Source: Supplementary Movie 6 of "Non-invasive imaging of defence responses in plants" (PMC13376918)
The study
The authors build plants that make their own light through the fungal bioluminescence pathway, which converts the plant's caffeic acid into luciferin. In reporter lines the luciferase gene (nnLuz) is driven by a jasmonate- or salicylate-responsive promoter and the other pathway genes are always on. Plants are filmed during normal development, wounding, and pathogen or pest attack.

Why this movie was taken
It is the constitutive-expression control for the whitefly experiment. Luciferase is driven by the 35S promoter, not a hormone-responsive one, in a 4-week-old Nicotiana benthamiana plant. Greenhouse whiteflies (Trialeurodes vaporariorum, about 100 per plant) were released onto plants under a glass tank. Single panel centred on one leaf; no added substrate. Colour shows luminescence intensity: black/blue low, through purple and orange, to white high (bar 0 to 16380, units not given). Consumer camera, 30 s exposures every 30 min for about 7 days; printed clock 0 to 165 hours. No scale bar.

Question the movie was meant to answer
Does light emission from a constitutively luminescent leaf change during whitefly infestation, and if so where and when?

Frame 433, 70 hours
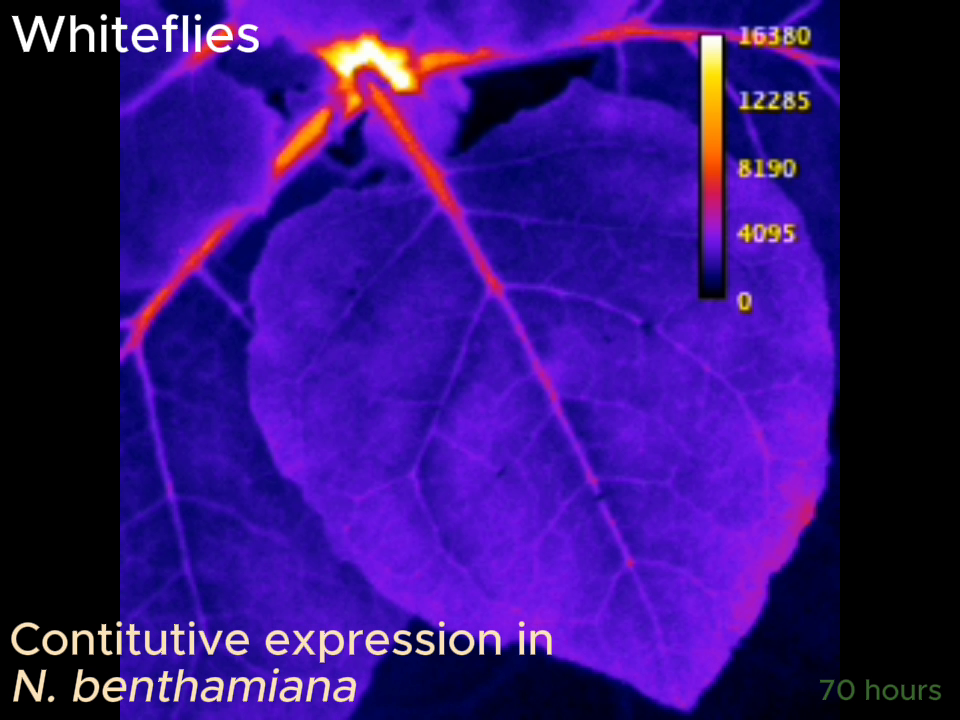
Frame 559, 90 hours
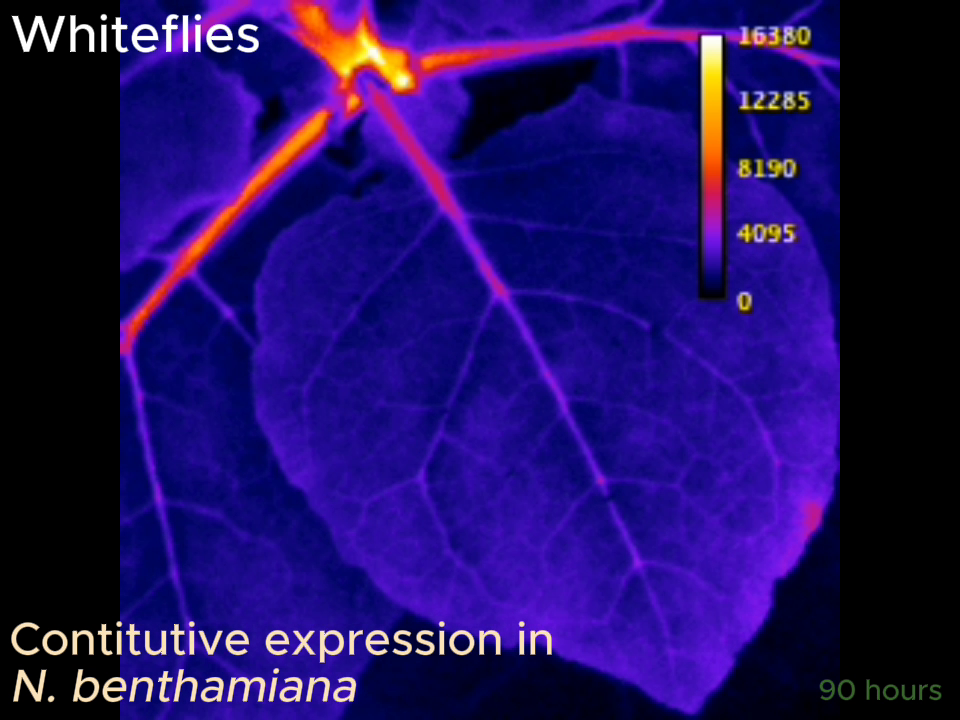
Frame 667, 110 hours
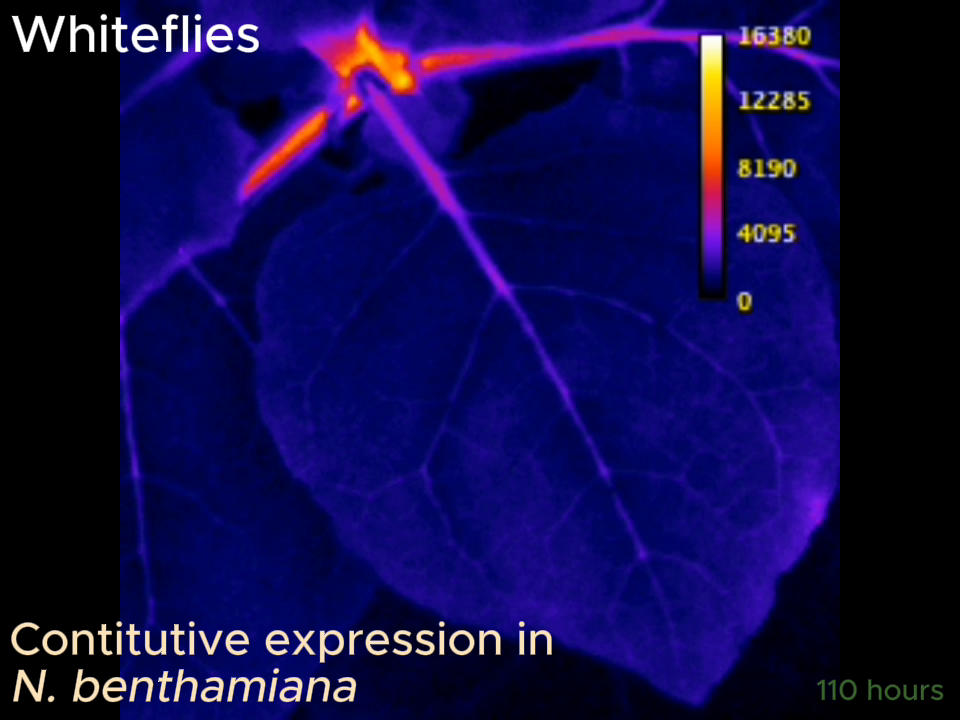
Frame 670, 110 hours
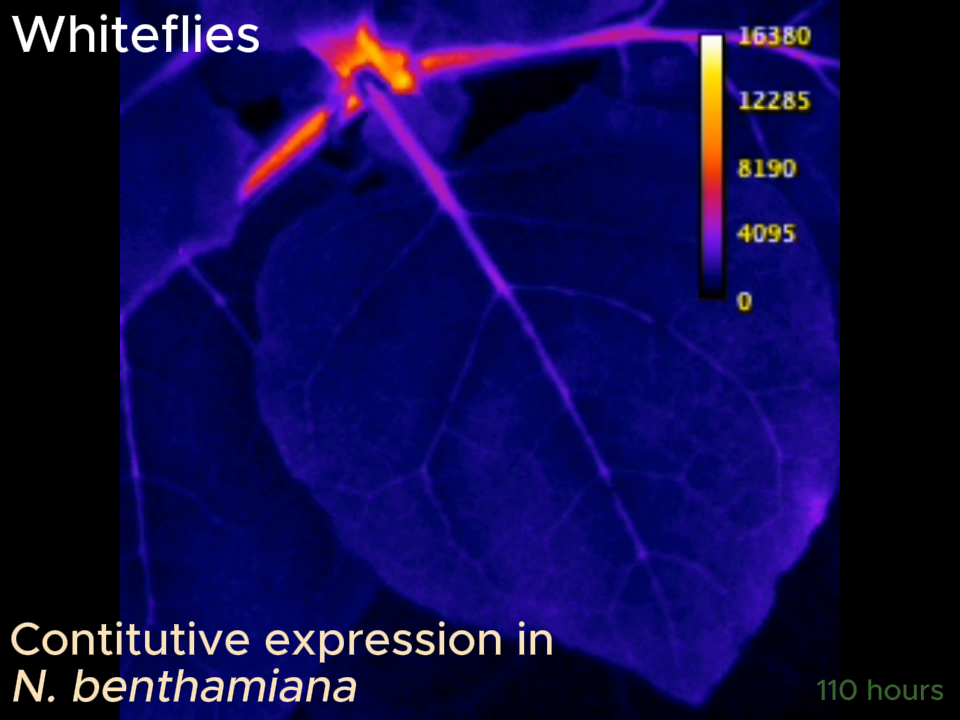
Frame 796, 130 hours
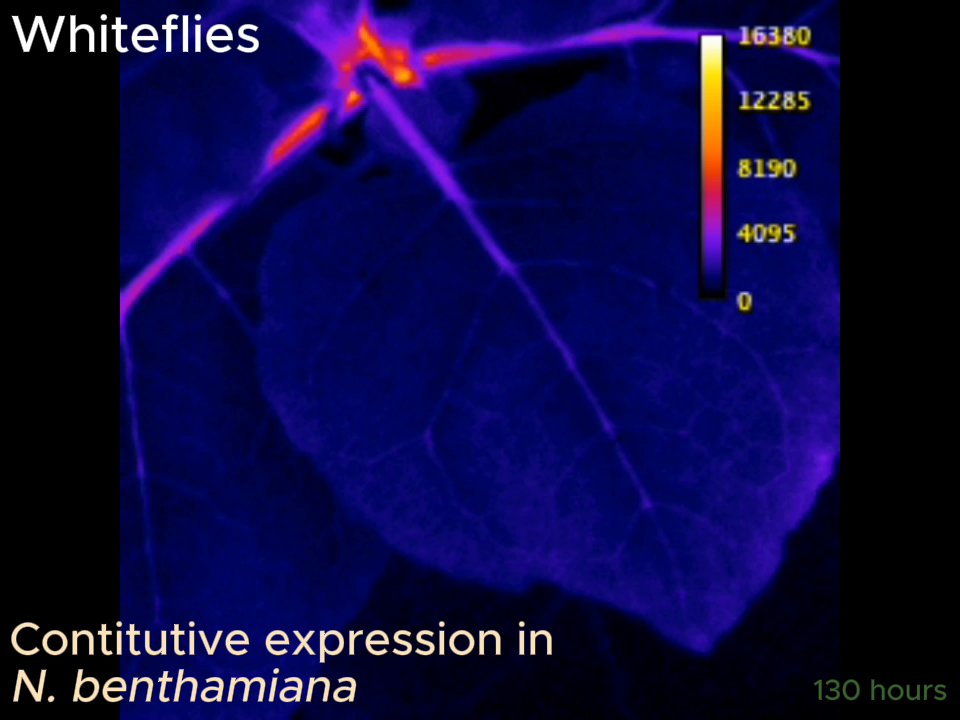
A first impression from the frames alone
Each daily up-switch has a two-phase response: an immediate jump, then a fast decay within a few hours. The notes record abrupt rises near 64, 88, 112, 136 and 160 h. Each is followed within about 1-4 h by renewed loss (from about 65, 91, 115, 138 and 162 h), with slower stretches or pauses later in most cycles. The falling baseline is therefore a staircase, with many of its steps starting just after the switch, rather than a smooth rhythm plus a separate decline. If the up phase is the lamp period (inferred from 16/8 h spacing; lighting is not stated), light onset may first raise output through temperature, or through NADPH for hispidin-3-hydroxylase. It may then lower output as a stored caffeic acid or luciferin pool is consumed, or as carbon is diverted to lignin and flavonoids. The pathway's need for NADPH and oxygen is established; the pool-depletion idea is a guess. Fast falls also began near 17 and 38 h, close to where earlier switches would lie, but no matching abrupt rises were recorded then.

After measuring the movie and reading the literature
Glowing leaf's daily step and slow fade separate
A constitutively glowing leaf jumps slightly at the same time every day and then loses light, but the fading is a smooth daily rhythm that usually begins before the jump and is fastest five to eight hours after it, and whether the jump is real extra light or stray light cannot be told.

The decisive experiment, moving the lamps, cannot be done on a movie, so cause stays open. What can be asked is whether jump and decay belong together.

The jump is real. The older leaf steps up at all seven switch times, 24 h apart, and the blade does too, very weakly at 39.5 h; both step down 16 h later. The early jumps thought missing were hidden in a brighter leaf. The same clock phases appear in both needle-wounded 35S movies, so live whiteflies are not needed; neither dim reporter movie shows a step.

What the jump is, is undecided. Across days its size here does not follow brightness, and in 14 of 18 up-steps of the three 35S movies it grows less than proportionally with local brightness. That suggests added light that is not the glow. But only 6 of 15 down-steps say the same, two late ones here look proportional, three Movie 4 regions step by a similar 3-4%, and in Movies 4 and 5 the step grows as the plants dim, unlike a constant leak. Stray or delayed light and a fast real light effect are about equally likely.

The fading is better defined. Blade brightness peaks 1-2 h after the jump in the last four scored cycles, as the first reader said. But loss is fastest 5-8.5 h after it in 6 of 6 cycles, not within the first hours. It has also begun before the switch in 5 of 5 blade cycles and in 24 of 30 region-cycles over four movies, although Movie 4 gives only 2 of 5. A decay caused by the jump should not precede it. Movie 9, with no detectable jump, shows the same staircase, fastest loss 7.5-10 h after the switch in 5 of 6 cycles. Movie 12 goes the other way, with early loss in 5 of 6 cycles. The long 35S movie has a strong 23.3-h period.

So the jump-then-decline sequence is seen, its 'fast decay' is not, and the reading of one two-phase response with a drained pool is not supported. A smooth daily rhythm plus a switch-locked step plus a multi-day decline fits better, although the fits alone do not demand the step. Clock, light and metabolic causes are untested, and each movie is one plant.

The paper shows only 0, 20 and 80 h stills of this leaf, and Fig. 2 has no 35S trace. The nearest paper opened reports 35S-luciferase rhythms in duckweed; what remains is a new case in fungal-pathway leaves, and a caution to control time of day.

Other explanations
(a) One response: light raises output, then a pool runs down. For: peak 1-2 h after the jump, a small further rise, and early loss in Movie 12. Against: pre-switch loss in 24 of 30 region-cycles, fastest loss hours later, staircase without jump in Movie 9. About 15%.

(b) Jump is a fast real change in glow (heat, NADPH, oxygen), separate from the rhythm. For: absent in both dim lines; late down-steps near-proportional; three Movie 4 regions give 80 units at 2058, 44 at 1437, 17 at 404, about 3-4% each. Against: 14 of 18 up-steps in the three 35S movies exclude proportionality on the low side; across-switch exponents -0.06, -0.91, -0.38. About 45%.

(c) Jump is optical: reflected stray lamp light or delayed chlorophyll light. For: the same low exponents; leaf-wide; Movie 5 gains 21 units at mean 1850 and 20 at 451. Against: only 6 of 15 down-steps exclude proportionality on the low side; in Movies 4 and 5 the step grows as the plant dims (Movie 4: 14-20 units early, 143 at 87.5 h), which a constant leak would not do; none in Movies 9 and 12. About 45%.

(d) Whitefly-driven: same clock phases in 2 of 2 needle-wound 35S movies. Under 3%.

(e) Video or colour-map artefact: sham times near zero in this movie. Under 4%.

(f) Leaf movement: spoils edges, apex, midrib and perhaps rates, but not a uniform step in several leaves. Under 3%.

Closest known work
Nearest: PMC12235419 (opened by passages). Luciferase under 35S gives a circadian bioluminescence rhythm in duckweed, attributed to luminescence efficiency. Same: daily rhythm from a constitutive promoter. Differs: click-beetle luciferase, duckweed, constant light.

PMC7164954 (opened by passages): fungal pathway in detached petunia flowers; the 35S control did not peak at the day-night transition, and the authors argue the ODO1 oscillation is not caused by natural caffeic acid variation. Same: pathway and promoter. Differs: transient, flowers, about a day.

PMC6530173: seen as title and opening only; circadian delayed chlorophyll fluorescence, relevant to rival (c). PMC10927554: no match for rhythm words. PMC12337302: nothing on rhythm found. PMC7610436: not available.

Left as new: only the daily loss profile of the fungal pathway in intact N. benthamiana leaves, plus an unexplained switch-locked step. The unavailable original autoluminescence paper may already describe it.

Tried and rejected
Medians of boxes were too coarse because of colour quantisation, so means were used. Apex and petiole traces were dropped because of movement. A first Movie 4 leaf box was overrun by a growing shoot and replaced. My first reading, a constant added optical offset, was weakened: a check gave near-constant size across days here and low exponents for up-steps, but near-proportional late down-steps, and steps that grow as plants dim in Movies 4 and 5. Fitted box amplitudes were unstable (28.5 in the older leaf, 9.4 in the Movie 5 leaf), so direct steps are quoted. The 111.5 h cycle is disturbed in several movies (Movie 5 leaf rises 3.6%/h in mid-phase; sham steps at 116.5 h reach -140 in Movie 4).

